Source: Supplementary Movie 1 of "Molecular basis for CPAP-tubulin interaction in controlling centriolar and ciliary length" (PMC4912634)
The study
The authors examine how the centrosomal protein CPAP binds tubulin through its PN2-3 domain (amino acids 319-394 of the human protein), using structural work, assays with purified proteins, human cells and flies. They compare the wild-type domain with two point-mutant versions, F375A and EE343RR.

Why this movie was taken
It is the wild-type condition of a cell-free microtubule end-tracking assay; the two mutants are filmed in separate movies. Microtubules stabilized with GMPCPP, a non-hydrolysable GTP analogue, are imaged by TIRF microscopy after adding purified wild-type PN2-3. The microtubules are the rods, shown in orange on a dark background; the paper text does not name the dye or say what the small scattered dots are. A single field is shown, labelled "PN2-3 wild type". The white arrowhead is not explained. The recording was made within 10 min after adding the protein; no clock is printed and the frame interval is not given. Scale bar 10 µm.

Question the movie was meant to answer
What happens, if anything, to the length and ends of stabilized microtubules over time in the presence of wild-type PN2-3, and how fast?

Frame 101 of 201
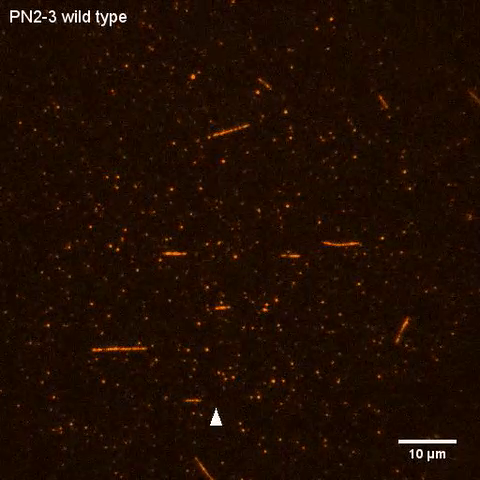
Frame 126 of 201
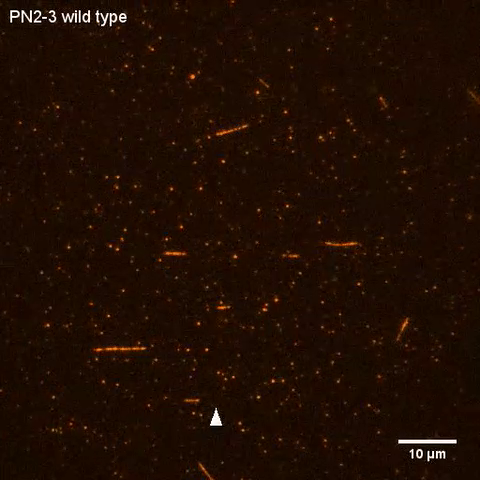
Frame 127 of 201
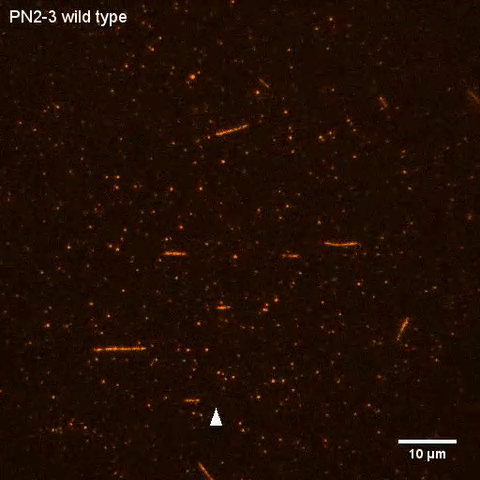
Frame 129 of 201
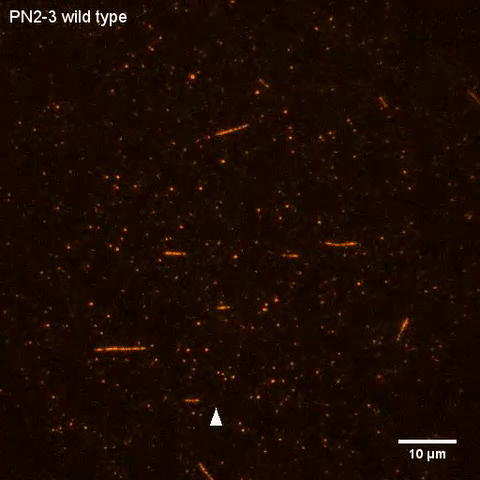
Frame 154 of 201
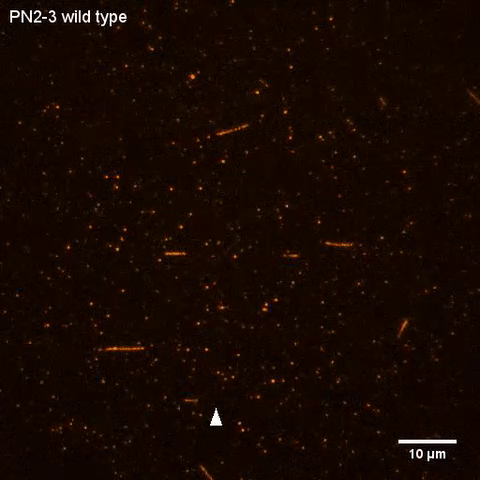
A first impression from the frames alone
A weak stretch of lattice opens behind the tip, which then vanishes in a step. Seen: the last roughly 2 µm at the left end becomes beaded and dimmer from about frame 109-143. A dark gap appears between frames 143 and 154, an isolated patch remains at the old tip, and it is gone by frame 161 (around 157 in the notes). The main lattice then holds near 6.7 µm to the end. Established: ordinary end depolymerization removes terminal dimers and should not leave lattice beyond a gap. Inference: protofilaments may have been lost unevenly, leaving a thin tapered sheet that broke, or PN2-3 may have widened a pre-existing lattice defect. That would be a second route of loss besides tip release. The gap lies where labelling already looked weak, so a few faint protofilaments could still bridge it. The patch could also be tubulin stuck to the glass.

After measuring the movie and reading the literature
Microtubule tip lost at an already faint spot
One of twelve microtubules followed in this movie lost the last micrometre of its shrinking end in two sudden drops, just beyond a faint spot present since early in the movie; the cause was not tested.

What could not be tested comes first. There is no label-free view, no buffer-only depolymerization movie, and only one event, on 1 of 12 filaments followed in the wild-type movie. The one control available for the key step, darkening of the gap, came out against the finding.

Seen: the long microtubule at lower left shrank slowly from its left end. About half a micrometre of it was faint at a fixed place from frames 20-40 onward (0.59 of the filament's interior; 0.53-0.58 until frame 140). The tip came to this spot; the spot did not arise at frame 109 as the first reader thought. From frame 141 it dimmed to 0.39 and then 0.31. A patch of about 0.9 µm beyond it dropped by a third between frames 146 and 147 and nearly vanished between 157 and 158, each drop about 8-9 times normal scatter (visible). The rest of the filament kept its left edge and about 6.8 µm.

The sudden patch losses are sound. The opening of the gap is not: with the inactive F375A protein, windows dim by as much on 9 of 21 filaments (7.4% of windows). Those filaments are fainter and noisier. No bright F375A window reached 0.70 in a 40-frame test, but the wild-type spot, at 0.72-0.73, did not either. The valley is never shown to be empty.

Cause is inference. The patch was as bright as lattice until frame 146, which argues against a thin sheet. It lay slightly off the main axis from the start, as a joint would. A weak or dim site in the seed, with a short end piece that let go or dissolved, fits best. A tubulin remnant on the glass is the main rival; one EE343RR filament leaves such a dot. I cannot show that sudden detachment is common: my step counts fired as readily in F375A (43 on 16 of 21 filaments) as in wild type (14 on 9 of 12), and a strict version found 1 of 12 wild-type, 0 of 22 F375A and 14 of 15 EE343RR filaments, confounded by fast shrinkage there.

The paper gives rates and one-end kymographs and uses "severing" in its Methods without data. Supplementary Figs 5, 6 and 12 do not show this assay. Nearest known is lattice disruption of GMPCPP microtubules by calcium (PMC5576077), with breakage without free tubulin in PMC13159159. What is left is one example, of low interest. An internal action of PN2-3 is possible but weakly supported (0.05).

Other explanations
1) PN2-3 opened an internal lattice defect (6%). For: dip/main drops at about f141, some 18 s before the first patch loss. Against: equal deepening on 9 of 21 F375A filaments; the main body's new end does not shrink; one event.
2) Thin tapered sheet that broke (7%). Against: patch/main was 1.0-1.19 for most frames from f100 to f146, so the distal piece was not thin.
3) Tip shrinkage over uneven labelling, with the patch a tubulin remnant on the glass (22%). For: a dot stays behind the retreating tip in one EE343RR filament (f50 on); faint dot at x=93-94 persists here. Against: the patch was elongated and as bright as lattice until f146.
4) Codec, bleaching or focus as the cause of the patch losses (under 5%): losses persist while main is steady. Bleaching and noise remain a fair account of the gap deepening.

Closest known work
Nearest, opened: PMC5576077: calcium-treated GMPCPP microtubules have disrupted lattice, likely gaps or holes. Same: GMPCPP lattice, loss away from ends. Differs: calcium, EM and repair assay, no tip fragment watched.
PMC13159159 (opened): without free tubulin microtubules disassemble by gradual tubulin loss; buckled ones break. Differs: GDP lattice, kinesin.
PMC7611741 (opened): 20% of capped GDP microtubules broke within the lattice under motors. Differs: motors, GDP lattice.
PMC7280784 (opened): laser-damaged dim sites bend and break; erosion gaps.
PMC3921467 (opened): seam content and surface clamping change GMPCPP stability; labelled microtubules anneal end to end.
PMC11756378 (opened): GMPCPP seeds depolymerize without soluble tubulin.
PMC2652345 (PN2-3, Cormier 2009) could not be read.
Left as new: one example of a tip piece lost at a pre-existing faint site with PN2-3 present.

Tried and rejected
End-jump count: 32 in F375A, not specific.
Isolated-patch detector: also fires in F375A.
Sustained one-frame loss: 14 on 9 of 12 WT but 43 on 16 of 21 F375A filaments, so not specific; my earlier statement that step losses on WT MT8 and MT9 support the event is withdrawn as a count. Only MT8 and MT12 had a valley that fell about a quarter beforehand (0.76, 0.71), besides MT1, where the remaining filament vanished; that run crashed before EE343RR.
Permanent one-step loss: 1 of 12 WT, 0 of 22 F375A, 14 of 15 EE343RR; in EE343RR fast shrinkage also triggers it, and it misses MT12, so it cannot count detachments.
Box-and-blur gap fit: residuals 80-160 counts, trend only.
Weakness starting at f109: rejected.

